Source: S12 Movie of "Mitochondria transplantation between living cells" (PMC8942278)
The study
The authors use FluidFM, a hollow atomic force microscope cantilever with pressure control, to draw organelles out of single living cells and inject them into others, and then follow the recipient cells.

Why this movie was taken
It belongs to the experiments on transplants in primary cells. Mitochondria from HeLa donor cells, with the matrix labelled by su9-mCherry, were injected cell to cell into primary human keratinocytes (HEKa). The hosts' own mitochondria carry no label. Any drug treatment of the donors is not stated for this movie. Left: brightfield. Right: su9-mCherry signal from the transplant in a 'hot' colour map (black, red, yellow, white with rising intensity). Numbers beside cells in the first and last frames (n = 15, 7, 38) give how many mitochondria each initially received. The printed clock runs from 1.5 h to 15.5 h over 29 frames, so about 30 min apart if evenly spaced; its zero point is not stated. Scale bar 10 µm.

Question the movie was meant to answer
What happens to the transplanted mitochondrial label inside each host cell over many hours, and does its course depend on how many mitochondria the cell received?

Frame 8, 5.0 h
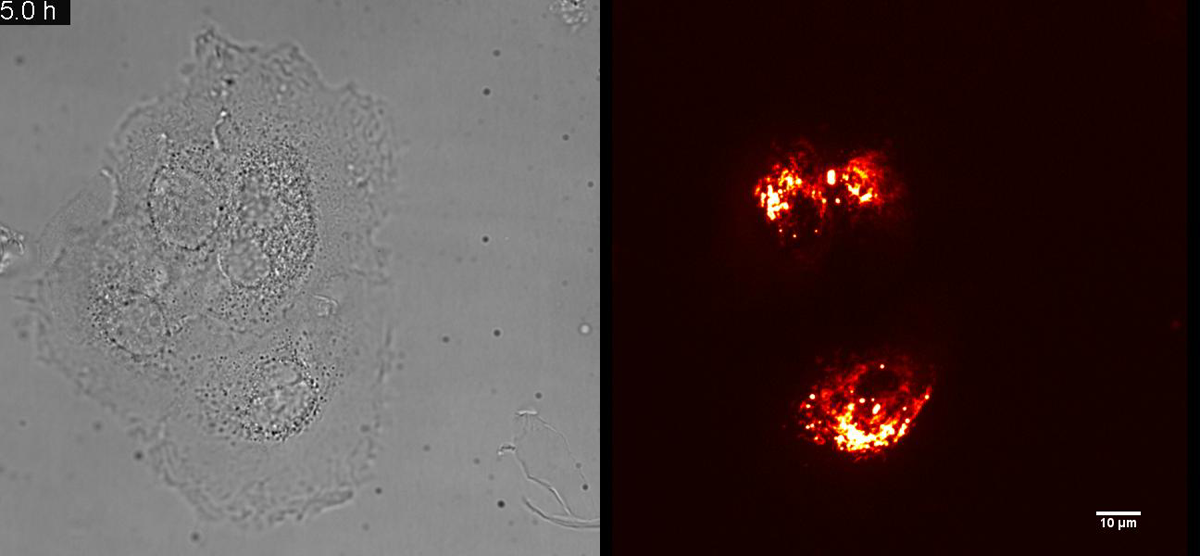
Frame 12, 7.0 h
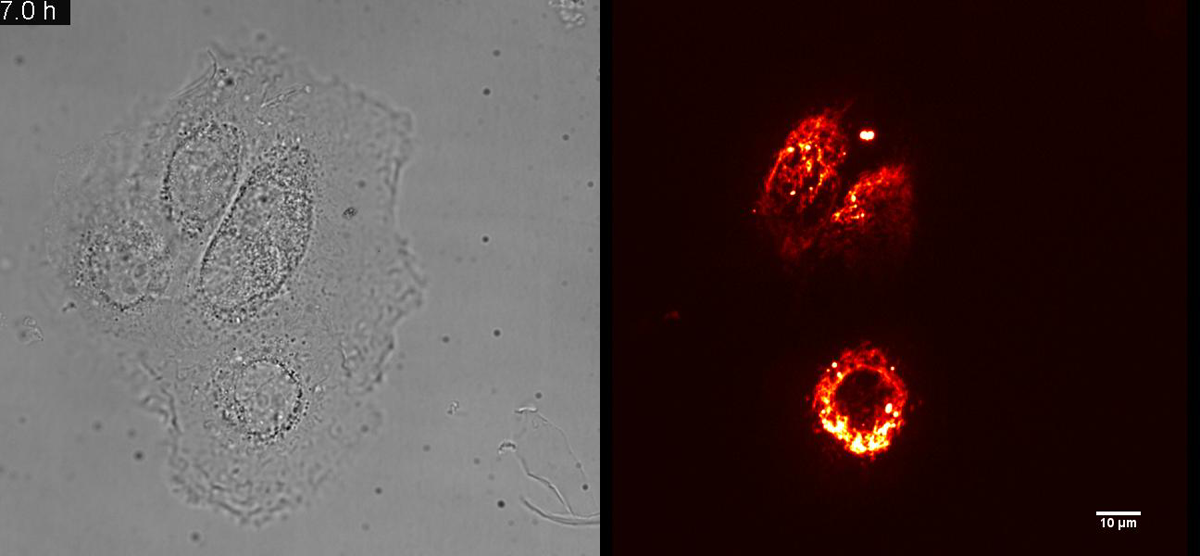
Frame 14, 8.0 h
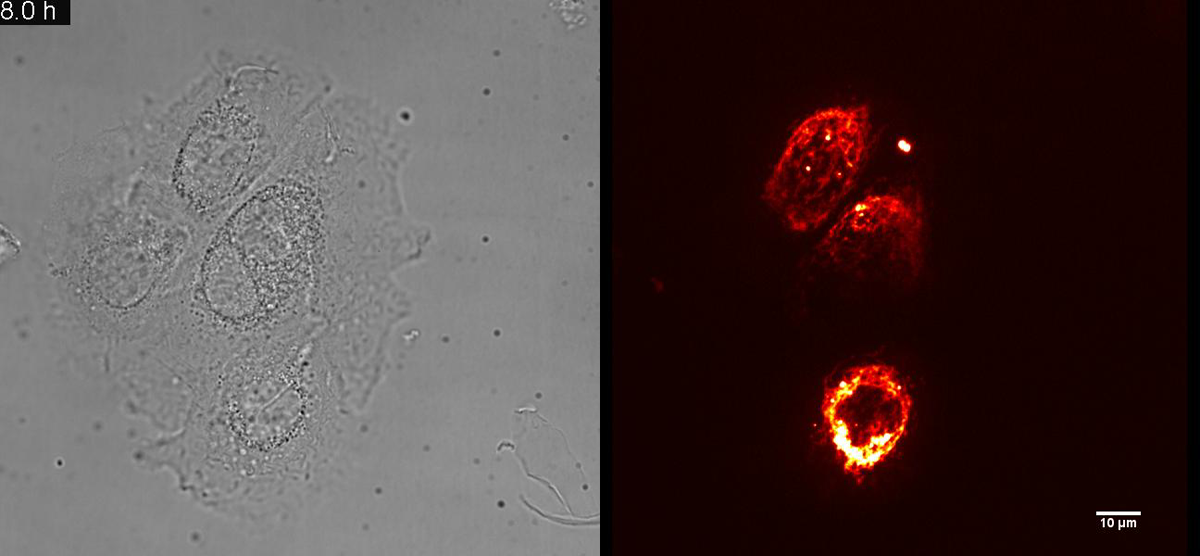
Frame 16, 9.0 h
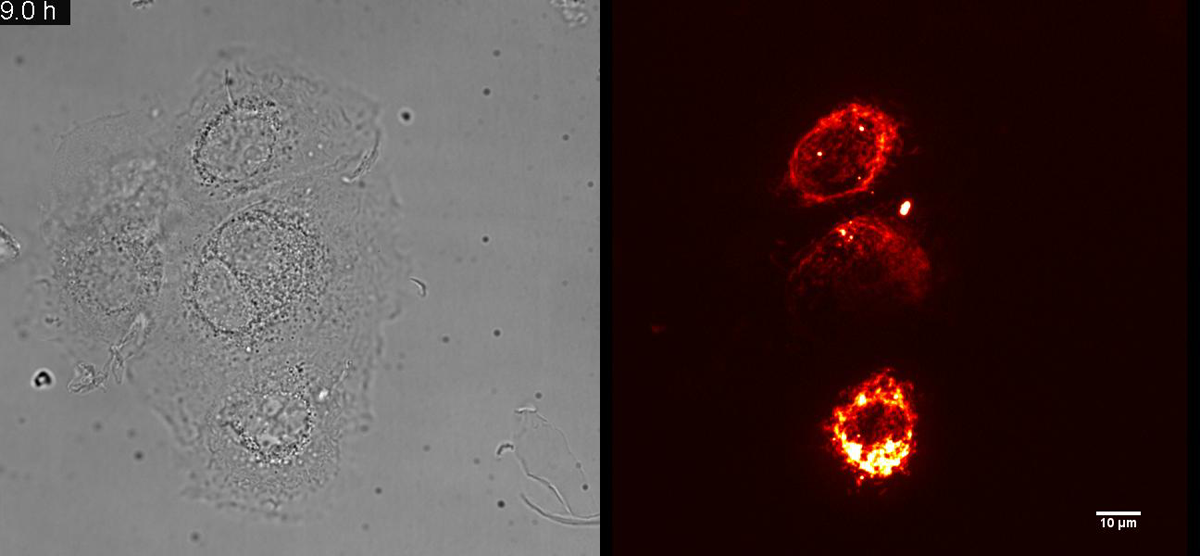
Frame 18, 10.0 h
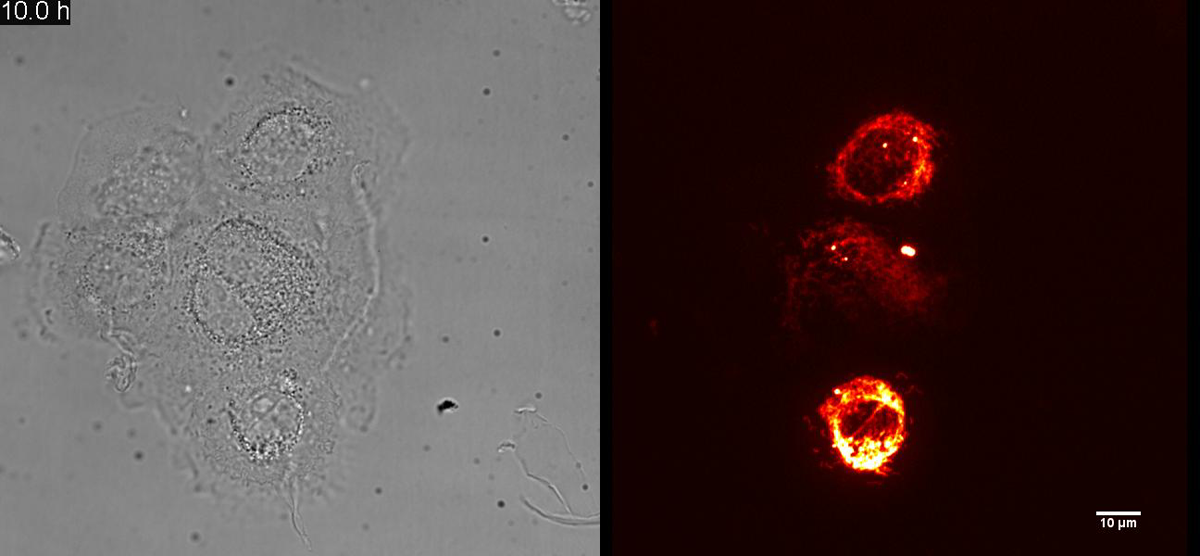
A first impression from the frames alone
One donor doublet stays saturated and two-lobed for about 10 h while it moves back and forth between two hosts that dilute almost everything else. Seen: the body first appears between the two hosts at 5.0 h. It overlaps the n = 15 network at 6.0 to 6.5 h, then lies outside both networks, overlaps n = 7 at 10.5 to 11.0 h, returns to the border at 11.5 to 14.5 h and lies over an n = 7 nucleus at 15.5 h. It tumbles but keeps two saturated lobes, which neither part nor open into threads, although it twice overlaps labelled mesh in projection. Established: mCherry survives in lysosomes, so lasting brightness does not prove a live mitochondrion. Inference: it may be a fusion-incompetent donor mitochondrion, two donor mitochondria inside one phagophore or lysosome, or a membrane-wrapped package on the cell surface. If it changed host, this would be spontaneous cell-to-cell passage of a transplanted organelle. Many inward and outward runs fit transport by opposing motors, but they also fit a surface particle carried by overlapping lamellae.

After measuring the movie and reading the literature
One transplanted doublet stays bright between two cells
One two-lobed piece of transplanted material kept its size and brightness for about ten hours while most of the label around it spread thin, and in the flat image it passed once from beside one recipient cell to beside the other, although nothing shows whether it was ever inside either.

What cannot be tested comes first. This movie has no depth, no membrane or lysosome marker and no quencher, so it cannot say whether the body is inside a cell, wrapped, or on the surface, nor whether it changed host. There is one body in one movie.

Keratinocytes that receive HeLa mitochondria usually blend them into their own network, so the red matrix label spreads and dims. One body here does not. In 22 of 22 frames from 5.0 to 15.5 h a two-lobed object of about 3 by 2 µm keeps its area and lobe spacing (1.15-1.66 µm) while turning. Other very bright pixels near the two upper hosts fall from 520 to about 30, so the measure does detect dilution. The centre is saturated: constant size is seen, constant true brightness is not.

It seems to be a physical object. Brightfield shows a pair of bright spots turning with the red lobes, beyond all shuffled averages. The pair needs a 2 px shift from the independent registration, and cross-validation held one way (13.5, null maximum 8.7) but not the other (p = 0.06).

'Back and forth' is too strong. There is one projected excursion: on the border at 5.0 h, on the n = 15 side at 5.5-6.5 h, then away. In that first stretch other clumps are as large, so its identity rests on shape; from 7.0 h it is the only body of its size nearby. From 8.0 h its steps follow n = 7 rather than n = 15 (0.72 versus 0.16, p = 0.014, 13 steps). Against that, it lies nearer the n = 15 label at 8.0-8.5 and 11.5-12.0 h. Similar bodies sit in n = 7 at 1.5-2.0 h, but clumps prevent tracing.

I favour an unfused donor body inside a host, free or wrapped (60%). Donor material outside, carried by overlapping margins, is a serious rival (30%), as following n = 7 would also fit a surface particle. Debris takes 10%. Passage between two cytoplasms: about 10%.

Persistence is already in the source paper: it defines primary particles and plots about one particle lasting to 13.5 h, with other long-lived remnants in S9 to S11. Elsewhere, transferred mitochondria stayed distinct for 15 h (PMC10042539), and transfer both ways without fusion is reported (PMC13340441). In S11, one transplanted mitochondrion opens within about 30 min, in another cell type. What remains is one projected crossing by one transplanted body: a lead for quenching and z-stacks, not a finding.

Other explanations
(1) Donor material outside, on or between overlapping keratinocytes (about 30%). For: hours on thin lamella and near the border, tumbling, no opening into threads, one projected border crossing. Against: lies over n = 7 perinuclear region in frames 19-20 and a nucleus in frame 29, though projection allows that. (2) Wrapped in an autophagosome or lysosome (about 25%, counted within the 60%). For: mCherry survives acid (established); S10A bright bodies at 19 h. Against: S10E enclosed signal becomes a larger, dimmer disc after 4:40 h, unlike this body; one example. (3) Debris or autofluorescent particle (about 10%). For: brightfield counterpart. Against: size and brightness of the donor bodies. Only one colour, so not excluded. (4) Two objects aligned by chance: rejected by near-constant spacing in 22 of 22 frames. (5) Saturation hiding dimming: peak level cannot be judged; near-constant area argues against a large loss only.

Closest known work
Nearest: PMC8942278 (source, opened): already plots persistent unfused particles in HEKa. PMC10042539 (opened): macrophage mitochondria in cancer cells stay distinct with no detectable signal loss over 15 h, 91% not membrane-wrapped, no membrane potential; same persistence, but naturally transferred and with fate markers. PMC13340441 (opened): transfer through nanotubes in both directions, transferred mitochondria not fusing, ending in lysosomes or degradation bodies; different cells and cause. PMC13655360 (review, opened in part): FluidFM fates and an unfused fate; the passages returned give no onward transfer. PMC4190914, PMC9674635 (abstract openings only): uptake and transfer of labelled mitochondria. Left as new: one projected crossing by one transplanted body, with true passage unproven.

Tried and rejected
Overlay with no vertical offset was wrong by about 8-10 px (texture correlation only 0.48-0.53); side-of-border readings use the corrected one. Tracing before frame 8 failed in saturated clumps. Unrotated brightfield mean shows no clear pair; the rotated mean does. Earlier claim that distance to label places it with n = 7 dropped: that measure has a 4.1 µm floor and favours n = 15 in frames 14-15 and 21-22; replaced by the motion test, whose centroids come from the label and whose frame 29 value may be pulled by the body itself. Gain drift or bleaching: background display level constant at 8.6 and total label steady. Searches for onward transfer found no match, a limited search.

